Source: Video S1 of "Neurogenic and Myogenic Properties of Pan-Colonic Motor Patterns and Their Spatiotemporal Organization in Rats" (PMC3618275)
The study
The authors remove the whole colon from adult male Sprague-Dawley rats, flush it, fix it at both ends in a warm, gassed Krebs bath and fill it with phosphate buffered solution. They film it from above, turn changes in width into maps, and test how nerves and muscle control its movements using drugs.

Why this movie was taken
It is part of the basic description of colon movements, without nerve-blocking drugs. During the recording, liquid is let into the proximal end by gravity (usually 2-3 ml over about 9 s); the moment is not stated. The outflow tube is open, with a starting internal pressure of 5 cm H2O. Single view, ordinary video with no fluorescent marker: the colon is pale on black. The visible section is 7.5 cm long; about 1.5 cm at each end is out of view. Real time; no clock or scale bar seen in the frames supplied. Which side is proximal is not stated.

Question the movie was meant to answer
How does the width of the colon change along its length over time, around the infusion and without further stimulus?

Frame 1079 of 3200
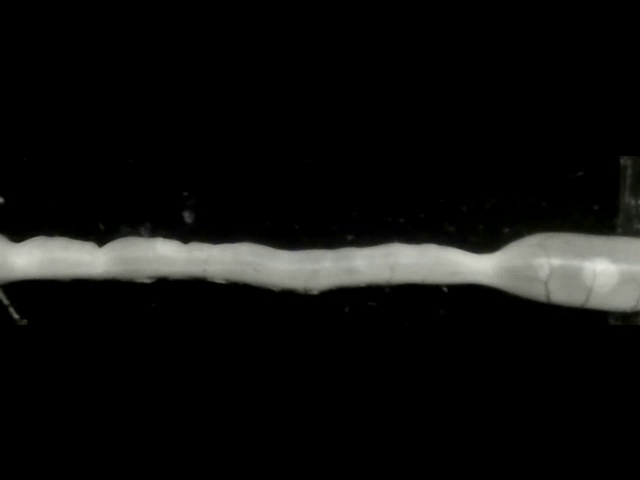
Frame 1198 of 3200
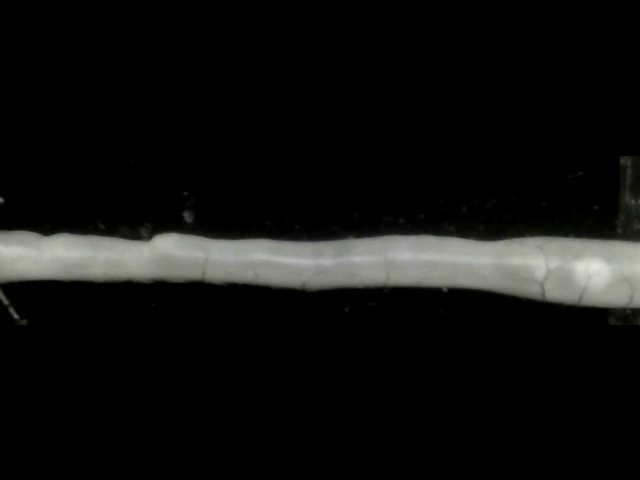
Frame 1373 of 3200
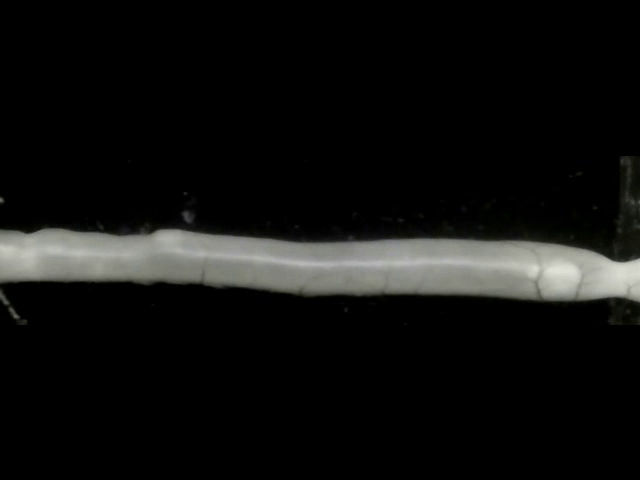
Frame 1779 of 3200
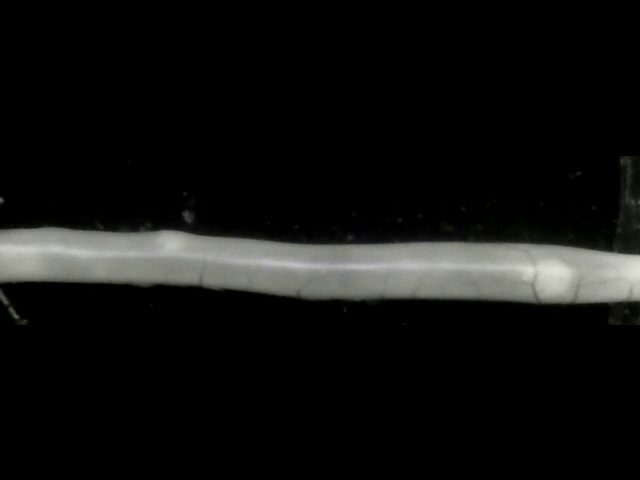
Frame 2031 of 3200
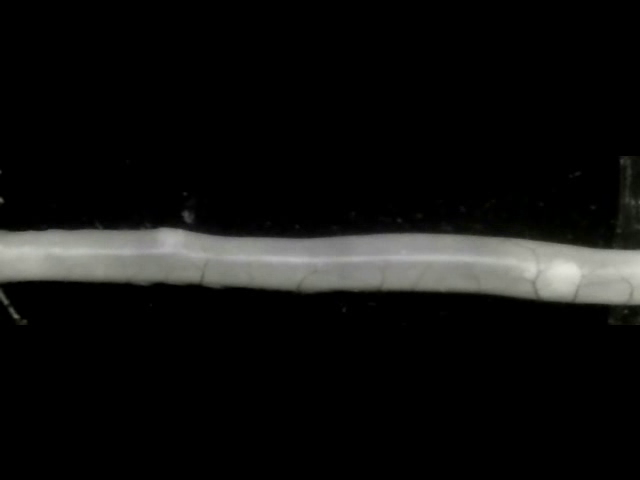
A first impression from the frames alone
A short distal segment never closes: both waves stop before it, and contraction restarts beyond it about 340 frames later. Frames: both long-distance contractions stall within about a millimetre of the same place (near 979 and 2323). A separate neck then forms about a centimetre farther distally (from about 1315 and 2675), with wider gut on both sides of it at first (1372, 2743), and spreads to the edge of view. The wall between, around the two prominent vessels, tapers but never becomes a closed sleeve. Inference: excitation may skip an inhibited or less excitable segment, or trapped fluid may later trigger the distal muscle by stretch. A width map could read this as a failed wave plus an unrelated ring, when it may be one delayed sequence. The limit need not be fixed, because waves in apparently the same colon run farther in other recordings.

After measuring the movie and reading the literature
Colon wave stops short, distal ring follows later
In this movie two of two waves squeezing along a rat colon stop about 1.3 cm before the edge of view and a separate ring closes about 1 cm farther on some 340-360 frames later, but the skipped stretch closes in two other recordings of what looks like the same colon, and the source paper's own map already plots the sequence.

The rat colon pushes fluid along with long distance contractions (LDCs): a tight sleeve whose front moves towards the anus. In this movie 2 of 2 sleeves stop short of the edge of view, at x=527 and x=531, about 1.3 cm from the edge and 0.2 mm apart measured from a wall vessel. Beyond lies a distended bulb of fluid. After the sleeve relaxes, a new ring closes about 1 cm beyond the stall, 336 and 360 frames after it, and spreads distally. The wall between, followed with its vessels, narrows only to 45-57 px, against about 58 at rest and 24-28 when closed. Duplicates, looping and tissue shift do not explain this. The observation is sound for these two cycles.

The tests that would show a cause (nerve block, outlet pressure, the hidden end) cannot be run on these files. The idea of a fixed inhibited segment can be checked partly, and fares badly. Videos S2 and S3 share a bright wall patch and bath debris with this movie, so they appear to show the same colon. In both, the sleeve closes the same stretch to 23-27 px. The distal vessels could not be matched, so exact wall identity is inferred.

Figure 1a, whose box is said to be this movie, plots the sequence. The first three LDCs end at about the same level, each followed by a dark spot at the distal edge. Two other distal contractions there run through the gap level, one before any LDC shown.

The text supplies an ordinary account: LDCs cover at least two thirds of the colon and are often followed by propulsive rings that help clear the distal colon. I infer that the gap is the space between where these LDCs ended and where the next ring began.

Some results go against full independence of ring and wave. The lag is similar in both cycles and roughly so in S2 (about 340 frames), where no wall was skipped. S3, however, gives no ring by its end. So a timing link is plausible, but it needs no gap. Stretch at its peak is a poor trigger: rings begin after the bulb has deflated, and in S2 after widths below rest. Outlet load may set the stopping place; that is untested.

What is left as new is a gap size and a lag in two cycles of one colon, plotted but not discussed by the authors. A side point, also inferred, is that the movie may show the second and third LDCs of the map, since it opens with a distal ring and shows no infusion step.

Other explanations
Rivals address different steps and may coexist, so figures do not sum to 100%.
1. Fixed inhibited or poorly excitable segment: about 5%. For: 2 of 2 stalls 0.2-0.5 mm apart. Against: the stretch closes in S2, S3 and 2 contractions of Fig. 1a. Needed test (wall-matched movies) only partly met.
2. Stretch by trapped fluid triggers the ring: about 20%. For: bulb of 72-76 px precedes both rings. Against: ring starts when width is back to about 60 px, some 270 frames after the peak; in S2 the ring follows widths of 40-48 px at x=635, below its rest of 56; in S3 a mildly wide bulb (63-66 px against 59) gives no ring. Hidden gut could still be stretched.
3. Mechanical load from the cannulated outlet sets the stopping place: about 35%, untested. For: bulb remains and the front creeps back. Against: sleeves go about 1 cm farther in S2 and S3 against a bulb.
4. One delayed sequence, ring tied to the LDC across the gap: about 25% as timing link, under 5% as a wave continuing invisibly in the wall. For: similar lags (2 in S1, about 340 in S2). Against: no ring in S3, longer delay after LDC 4 and a contraction with no LDC before it in Fig. 1a; no narrowing crosses the gap.
5. Optical, drift or looping artefact: under 2%.

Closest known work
Nearest opened: PMC3618275 (source). Same preparation; plots the sequence and describes LDCs followed by distal RPMCs. Left as new: only the size of the gap (about 1 cm) and the lag (336, 360 frames).
PMC11101669 (opened, keyword passages only): same rat colon method; control LDC length averages 8.38 cm, LDCs 'most often' reach the distal end, RPMCs can start distally. Those passages give no LDC-to-ring lag.
PMC3997013 (search abstract only): rabbit distal colon, distension-driven loop; bears on rival 2.
PMC7040375 (search abstract only): mouse colon under different pressures; no gap result seen in the abstract.

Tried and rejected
Looped or duplicated footage: rejected. Tissue shift making the gap appear: rejected by following the vessels. Template matching of v1/v2 in S2 and S3: failed; only the bright patch and debris matched in both, plus the x=205 vessel in S3. The white disc jumps relative to the wall (about frames 795, 1315, 2040-2160, 2720), so it is probably a bubble, free content or a reflection, and is not used as evidence. Lags are in frames because frame rate was not measured; comparing them with S2 and S3 assumes equal rates. The S2 lag is read from sampled widths, not fitted.

